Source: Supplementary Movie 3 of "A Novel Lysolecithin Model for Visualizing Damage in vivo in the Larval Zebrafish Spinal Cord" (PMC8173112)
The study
The authors inject lysolecithin, a compound used in mammals to make demyelinating lesions, at a focal site in the spinal cord of living, anaesthetised larval zebrafish, and film how glia, myelin, axons and phagocytes behave afterwards.

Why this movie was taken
It is part of the description of the phagocytes in this model. A Tg(mbp:egfp-CAAX);Tg(mpeg1:mcherry) larva was injected with lysolecithin at 4 days post-fertilization. Green is membrane-tethered GFP in mbp+ oligodendrocytes (myelin sheaths, in dorsal and ventral spinal cord); red is cytosolic mCherry in mpeg1+ macrophages/microglia. Single panel, spinning disc confocal, z-stacks; lateral view, anterior left, dorsal up (as in the matching figure). One image every 15 min. The caption gives 2 to 10 h post-injection, but 20 frames at this interval cover only about 4.75 h, so the exact window is unsure. No clock is visible in the first and last frames. Scale bar 25 µm. No control-injected larva is shown.

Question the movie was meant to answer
What do the mpeg1+ cells do in the lysolecithin-injected region of the spinal cord over time?

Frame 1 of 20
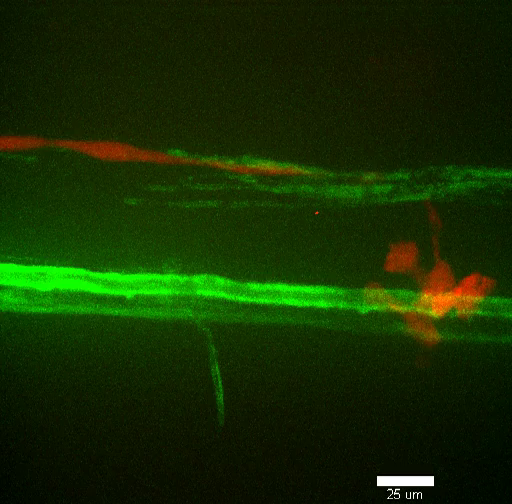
This is the spinal cord of a living larva a few hours after lysolecithin, a membrane-disrupting lipid, was injected at one spot. Oligodendrocytes wrap long axons in myelin, and membrane-tethered GFP in mbp+ cells outlines those sheaths in a dorsal and a ventral tract. Macrophages and microglia, filled with mpeg1-driven mCherry, normally patrol tissue and engulf dying cells and debris; mpeg1 alone cannot separate the two types. The experiment asks how these phagocytes behave as damaged tissue is cleared.

Phagocytes are already present. At least three or four cell bodies cluster on the posterior part of the ventral tract, several of them compact and rounded, and one sends a thin process up toward the dorsal myelin. Another cell, or cells end to end, stretches along the dorsal tract, a shape that suggests migration or confinement along the cord's edge. The ventral sheaths still run continuously, while dorsal myelin is thin, patchy and almost absent anteriorly. That gap could be early lesion, but dorsal myelin is probably sparser at this age anyway, and the injection site is not marked. A faint mbp+ strand leaving the cord ventrally is probably myelin along a motor nerve. Overlap between phagocytes and sheaths in this view does not yet prove contact or uptake.

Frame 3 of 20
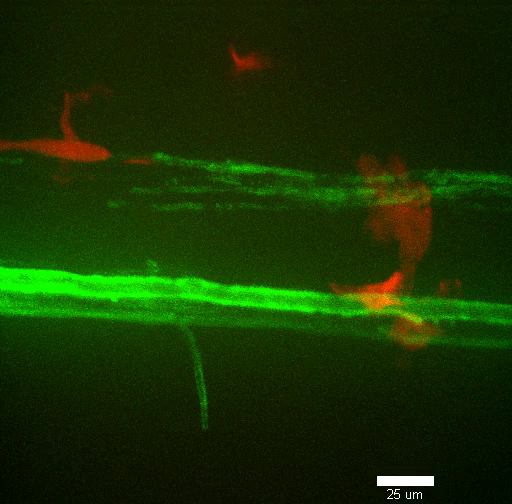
The phagocytes are actively reshaping and redistributing, while the myelin they work around stays largely unchanged. Within about 30 minutes, the posterior group goes from mostly sitting on the ventral tract to spanning the cord. Cells first swell into the space between the tracts, then a broad, lobed phagocyte, or several overlapping, reaches across the dorsal sheaths. Others stay ventrally, one now spiky and one rounded. The group keeps its position along the cord, so a local cue, perhaps damage or debris, probably holds it there.

The elongated anterior cell withdraws its posterior extension by roughly 80 µm, mostly in the second half, leaving a short remnant just ahead of its blunt end, and sends a branched process dorsally, which suggests actin-driven exploration. Another mpeg1+ cell appears dorsal to the cord and, if it is the same cell, moves about 40 µm anteriorly in 15 minutes, so not every phagocyte is heading to the cluster.

Ventral sheaths remain continuous and dorsal myelin keeps its patchy pattern; no uptake of mbp+ membrane is evident.

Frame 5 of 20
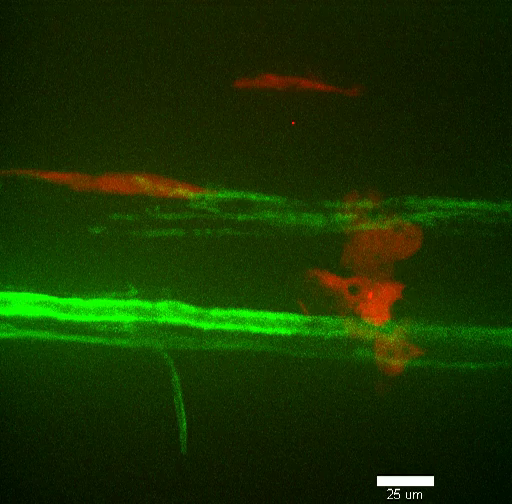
The phagocytes keep working at the same stretch of cord, and one may now be handling engulfed material. In the posterior cluster, the dorsal lobes retract and partly reappear, while a bright cell spreads along the ventral myelin, then sits mostly in the space above it. That cell now surrounds a round void about 5 µm across that excludes cytosolic mCherry. This fits a phagosome or large vacuole, though it could be a gap between processes. It holds no obvious mbp+ membrane, so myelin uptake remains unproven.

The anterior cell reverses its earlier withdrawal: it loses its dorsal branch, pushes a posterior tip along the dorsal myelin, and its body follows by roughly 30 µm, leaving a thin trailing process. It is heading toward the cluster, perhaps recruited. The phagocyte dorsal to the cord also reverses: it moves about 25 µm back posteriorly in the first 15 minutes, then holds its place while stretching to about 55 µm.

Ventral sheaths near the cluster look fainter and less crisp, possibly early damage, but the cord shifted before this frame, so focus may explain it.

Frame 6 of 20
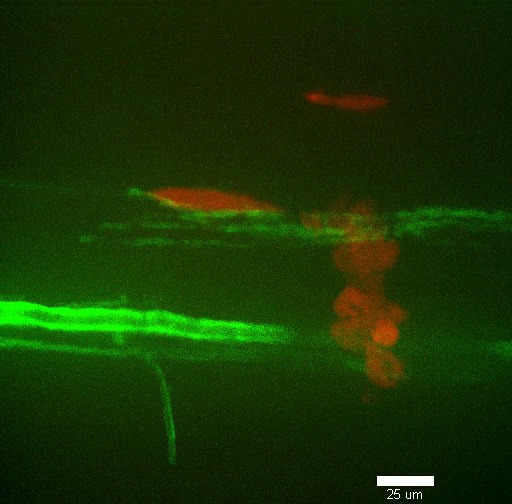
The phagocytes are converging on one level of the cord, and the ventral myelin there is fading. The anterior cell glides about 40 µm posteriorly along the dorsal tract in 15 minutes, retracts its long tail and compacts into a spindle, as expected of directed migration with rear contraction. Its tip now nearly meets the cluster, strengthening the case for recruitment. The sheath it had overlain stays behind, so that overlap was passage, not evident uptake. The phagocyte dorsal to the cord also shortens and shifts posteriorly toward the cluster's level.

Within the cluster, spread lobes give way to rounded bodies spanning the cord, one a bright compact sphere and another ring-like around a dim centre. Rounding could reflect engulfment or amoeboid movement; neither is proven.

The ventral sheaths lose nearly all mbp+ signal from just anterior of the cluster, while dorsal myelin persists. This may be local demyelination, but the blurred, tapering edge also fits the tract leaving focus after another cord shift.

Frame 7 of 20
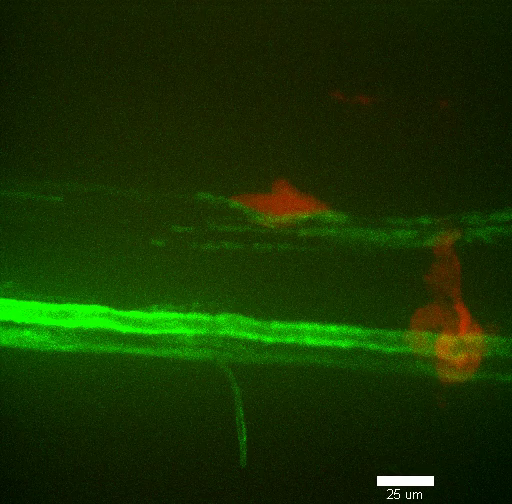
The phagocytes hold their place in the cord while reshaping, and the ventral myelin proves to be still there. The motor-nerve strand and dorsal sheath ends shift together by about 30 µm, so the whole cord has moved. Measured against them, the anterior cell barely travels; it draws in both ends and raises a blunt dorsal protrusion, perhaps pausing to probe. Its gap to the cluster widens, so recruitment has stalled.

The cluster also keeps its level but narrows to a column, withdrawing most of its lobes from the dorsal myelin, where patchy sheaths remain. Ventrally, a ring-like phagocyte surrounds an mCherry-poor centre several micrometres wide, consistent with a vacuole or curled processes. The mbp+ signal there lines up with passing sheaths, so overlap explains it without uptake.

The ventral sheaths again run to the cluster, so their apparent loss last frame was mainly focus, not demyelination. The phagocyte dorsal to the cord leaves only faint pieces, probably a focus effect too.

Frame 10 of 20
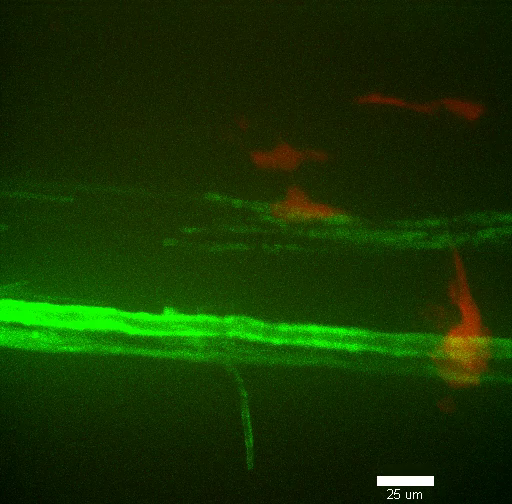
The anterior phagocyte divides, so local proliferation adds to the phagocyte pool here. It draws in its processes and rounds into a sphere of about 20 µm, then becomes two touching spheres of about 15 µm each, similar in brightness, as expected when cytokinesis splits one volume. Within another 15 minutes the daughters lie about 25 µm apart and spread again, one on the dorsal myelin and one dorsal to the cord. No chromatin is labelled, but a second cell arriving fits less well. The earlier "pause to probe" was probably preparation for mitosis. Whether lysolecithin triggered it cannot be told without a control.

In the cluster, a dim phagocyte broadens across the cord, then largely disappears by retraction or leaving focus. A brighter cell remains ventrally, with a tapered process reaching toward the dorsal sheaths. Its ring-like centre is gone, weakening the case for a lasting vacuole. The phagocyte dorsal to the cord, reduced to faint pieces before, is visible again as a cell about 55 µm long, so it had probably changed depth rather than left. Myelin persists in both tracts, including beneath the dividing cell.

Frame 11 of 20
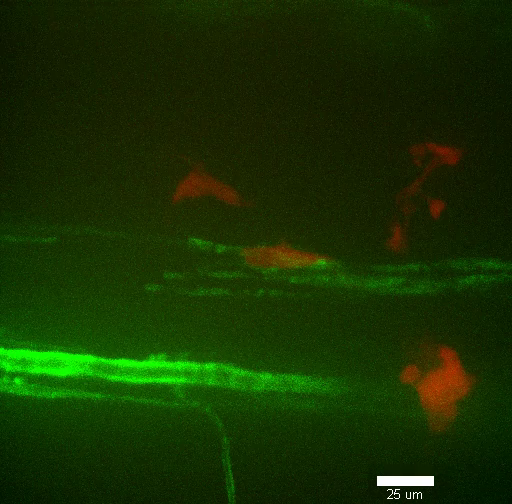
The two daughter phagocytes now behave differently, as independent cells. Measured against the sheath ends and motor-nerve strand, which shift together by about 20 µm, the daughter dorsal to the cord migrates roughly 30 µm anteriorly, away from the cluster, and spreads into a crescent. Its sister stays on the dorsal myelin, flattening along the sheaths. Division therefore adds cells here without sending both to the cluster.

The posterior phagocyte dorsal to the cord keeps its body in place but withdraws its anterior arm and extends a thin, branched process about 40 µm ventrally, ending near the dorsal myelin, probably to probe the cord. The ventral cluster cell pulls in its tapered process and becomes compact and lobed.

Ventral myelin again fades anterior to this cell. As in frame 6, a change of focus with the cord shift is likelier than demyelination. The cell's mbp+ overlap vanishes with the sheaths, which favours overlap over uptake.

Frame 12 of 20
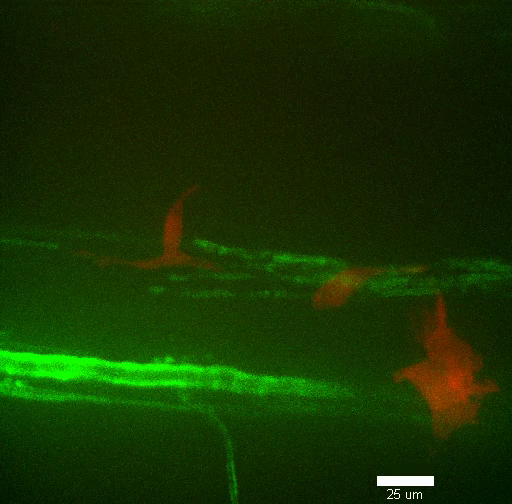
The phagocytes redistribute back onto the cord. The anterior daughter, which had been moving away, turns ventrally by about 25 µm, if it is the same cell. It becomes T-shaped: a dorsal stalk remains, probably its trailing end, while thin arms spread about 60 µm along the dorsal tract and into its myelin-poor gap. Its sister travels roughly 25 µm posteriorly toward the cluster, led by a thin process along the sheaths. Recruitment of this lineage is therefore delayed rather than absent, and the sheath the sister leaves behind is intact.

The ventral cluster cell grows to about 60 µm tall, with pointed protrusions reaching the dorsal myelin. The phagocyte dorsal to the cord has vanished after probing ventrally, so it may have joined the cluster. The larger area without obvious dimming fits an added cell better than one cell flattening, but focus could explain both changes.

The ventral sheaths still fade before the cluster, with only a faint trace continuing; demyelination remains unproven.

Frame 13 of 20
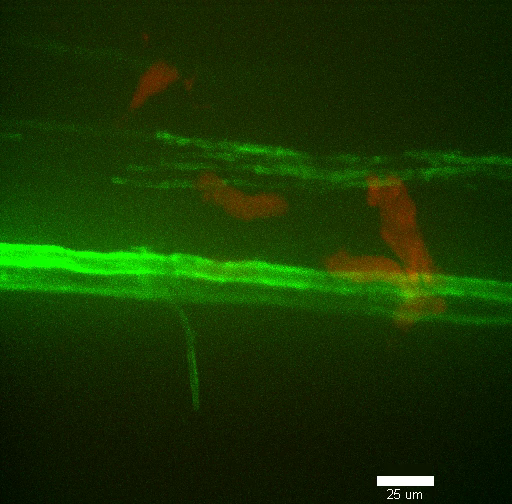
The phagocytes show that recruitment here is reversible, and the ventral myelin proves to be intact. Sheath ends and the motor-nerve strand shift together by about 50 µm, so cell travel is judged against them. The anterior daughter abandons its brief contact with the cord: it withdraws the arms it had spread along the dorsal tract and retreats about 20 µm dorsally as a compact wedge. Its sister, if correctly followed, loses its posterior process and reverses about 25 µm anteriorly, settling just below the dorsal sheaths. It might instead have joined the cluster while another cell appeared. Both reversals suggest short sampling visits rather than steady attraction.

The cluster opens into a column spanning the cord, an arm along the ventral tract and a lobe beneath it, probably more than one cell, supporting an added phagocyte. A further, dim and blurred mpeg1+ cell about 35 µm long appears along the ventral tract anterior to the cluster. It could have migrated there or come into the imaged depth with the cord shift.

Ventral sheaths now run through and beyond the cluster, so the fading in frames 11 and 12 was mainly focus, not demyelination. The strong mbp+ overlap follows these passing sheaths, so uptake remains unproven.

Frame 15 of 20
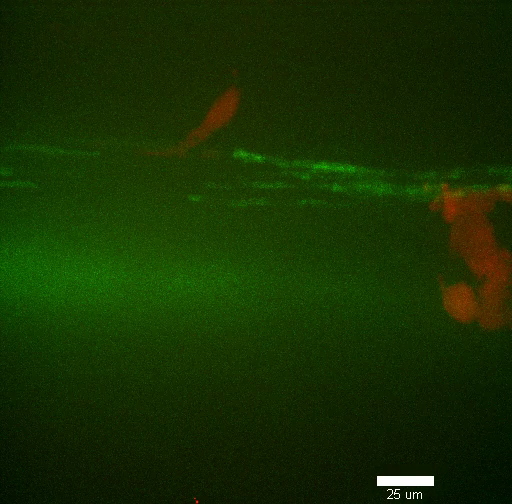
The posterior cluster reorganises without clearly growing, while the anterior daughter returns to sampling the dorsal tract. In the first 15 minutes the cluster's column broadens toward the dorsal sheaths and its ventral arm rounds up. In the next 15 minutes it becomes a lobed mass that also reaches posteriorly along the dorsal myelin. Its visible area stays near 1,500-1,600 µm², though the field edge now cuts it. The sister below the dorsal sheaths barely moves at first, then is gone. It may have joined the cluster, which would mean crossing roughly 40-60 µm in 15 minutes, but leaving focus is equally possible.

The dim phagocyte along the ventral tract, if it is the same cell, migrates about 60 µm anteriorly in the first 15 minutes, away from the cluster, then is lost with the ventral sheaths. Measured against the dorsal sheath ends, which shift by about 35 µm, the anterior daughter's body hardly travels. It slims and extends a process ventrally, then anteriorly along the myelin-poor gap, another brief exploratory reach.

The ventral sheaths and motor-nerve strand dissolve into diffuse haze, so this is focus loss, not demyelination. With those sheaths out of focus, the ventral phagocytes stay well defined but show no distinct mbp+ inclusions, so their earlier signal was probably overlap, not engulfed myelin.

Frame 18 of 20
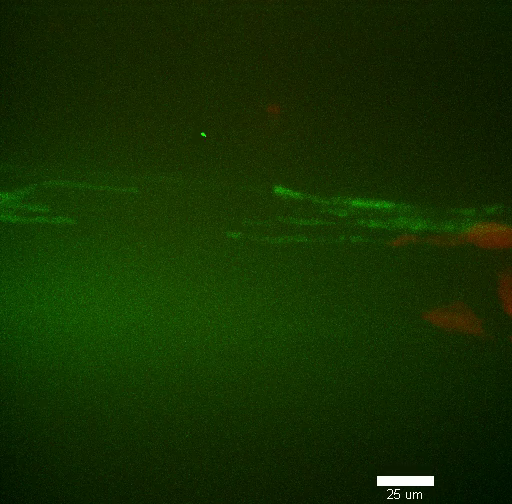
The phagocyte cluster is loosening into separate cells that advance anteriorly, while the anterior daughter drops out of view. Measured against the dorsal sheath ends, the main column stays at its level, though a cord shift of about 25 µm carries much of it past the field edge. First the dorsal and ventral parts separate. Then, in the last 15 minutes, the dorsal cell extends a process about 30 µm along the underside of the dorsal myelin, and a wedge-shaped cell stands clear of the ventral mass, its tip about 20 µm further anterior. Both probably reflect actin-driven exploration, so consolidation was temporary.

The anterior daughter first reaches about 25 µm further along the myelin-poor gap, then thins into dim beads and leaves one faint spot. The dorsal sheaths stay sharp, so the whole field did not lose focus; the cell may have changed depth or fragmented in death, which these frames cannot distinguish.

Dorsal myelin keeps its pattern, and the detached phagocyte shows no distinct mbp+ inclusion. Ventral myelin remains too blurred to judge.

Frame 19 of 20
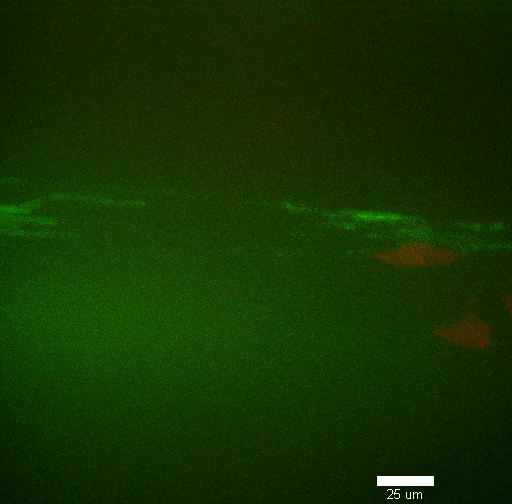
The dorsal phagocyte turns its exploratory reach into real migration, moving its body into the process it had just extended. Measured against the dorsal sheath ends, which shift by only about 7 µm, its body advances roughly 35 µm anteriorly in 15 minutes, while its leading tip gains only about 12 µm. Its rear withdraws and the cell becomes a compact spindle just under the dorsal myelin. This order suggests that the process found a path, after which actomyosin contraction probably pulled the bulk forward. The cell is leaving the cluster's level, so attraction there is not lasting.

The wedge-shaped ventral cell moves only with the cord, and its posterior end becomes blunter. The anterior daughter's last faint spot is gone, without settling whether it changed depth or died.

Sheath remains where the dorsal phagocyte had lain, so its stay did not visibly strip that myelin. Several lower dorsal sheaths dim, including ones away from it, so a small focus change is likelier than loss.

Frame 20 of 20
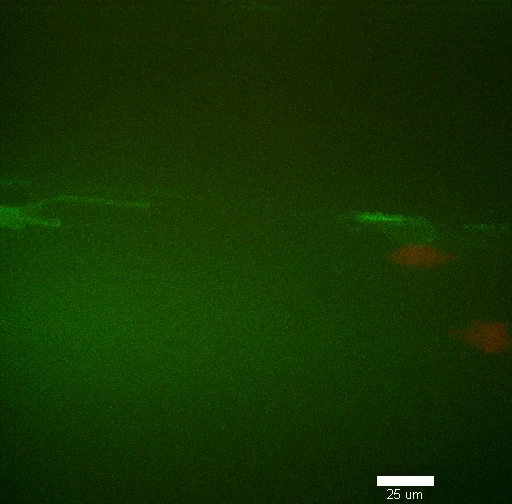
The dorsal phagocyte stops after its migration. Measured against the dorsal sheaths, which shift by only about 2 µm, its body stays put while both tips draw in by roughly 5 µm each, shortening it from about 40 to 30 µm. Losing both its leading process and its tail suggests that the forward drive has ended, so its departure from the cluster's level was another short bout of movement. It now lies against a faint, curved mbp+ outline that was already there, perhaps an oligodendrocyte body or process, but contact is uncertain and no mbp+ material appears inside the phagocyte. The wedge-shaped ventral cell drifts about 5 µm posteriorly, too little to call migration.

Lower dorsal sheaths fade further, both near this phagocyte and far anteriorly, so focus drift is likelier than myelin loss.

Overall, mpeg1+ cells gather, sample, divide and disperse here, but this movie shows neither clear myelin uptake nor proven demyelination, and without a control their behaviour cannot be attributed to lysolecithin.

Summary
In this larval cord, mpeg1+ macrophages/microglia move among axons whose myelin is outlined by mbp-driven membrane GFP. Times count from the first frame, at 15 min per frame. At 0 h, several phagocytes already cluster posteriorly on the ventral tract while another stretches along the dorsal tract. By 0.5 h the cluster spans the cord, and it stays near one level while its cells spread, round up and retract, so a local cue probably holds it. The anterior cell glides toward it by 1.25 h, stalls, then rounds and divides by about 2.25 h. The daughters wander separately, making brief, reversible visits to the dorsal tract. The cluster's visible area falls by about 60% between 1 and 2.5 h, roughly doubles by 3.25 h without regaining its earlier peak, then loosens by 4.25 h; changes of depth may account for part of this. One cell migrates about 35 µm anteriorly by 4.5 h and stops by 4.75 h. The ventral sheaths prove continuous when focus returns (frames 7, 13), but late focus loss leaves their final state unknown.

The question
The movie answers this partly. It shows mpeg1+ cells persisting in a cluster that spans the cord for much of frames 3-15, migrating along the dorsal tract (5-6, 18-19) and probably the ventral tract (13-14), extending and withdrawing processes (11-13), dividing (7-10) and partly dispersing (18-20). They are therefore motile and exploratory, with mostly short-lived attraction of individual cells. It does not show what they engulf: mbp+ overlap follows passing sheaths and disappears with them, and no clear mbp+ inclusion is seen. Nor does it show demyelination, because focus and cord position change repeatedly. In the study's companion movie with a marked injection site, phagocytes gather beside that site and also pass through myelin layers. Here the site is unmarked, so recruitment to the lesion is only probable. Microglia also migrate through uninjured larval zebrafish cord (PMC4553390), so without a control no behaviour can be assigned to lysolecithin.

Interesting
A phagocyte divides in or beside the cord (frames 7-10), so local proliferation could enlarge the pool alongside recruitment. I am fairly sure of division, but not of its cause. A nuclear reporter or EdU labelling, compared with control-injected larvae, would test both.

A phagocyte outside the dorsal cord probes toward it, then vanishes as the cluster enlarges (frames 11-12). This could be a peripheral macrophage entering the cord. Confidence is low, because focus could explain both changes, and the same cell had already faded and returned once (frames 7-10). Photoconverting peripheral cells, with a microglial marker and a labelled cord boundary, would test it.

Clustered phagocytes form rings around round, mCherry-poor centres (frames 5-7) without evident mbp+ cargo. These could be phagosomes holding neurons, other glia or debris rather than myelin; microglia clearing ablated neurons in larval zebrafish cord form similar phagosome-like structures of about 10 µm (PMC4553390). Confidence is low to moderate, since curled processes look similar and the ring is gone by frame 10. Faster, higher-resolution stacks with a phagosome or acidification reporter and a dying-cell label would test it.

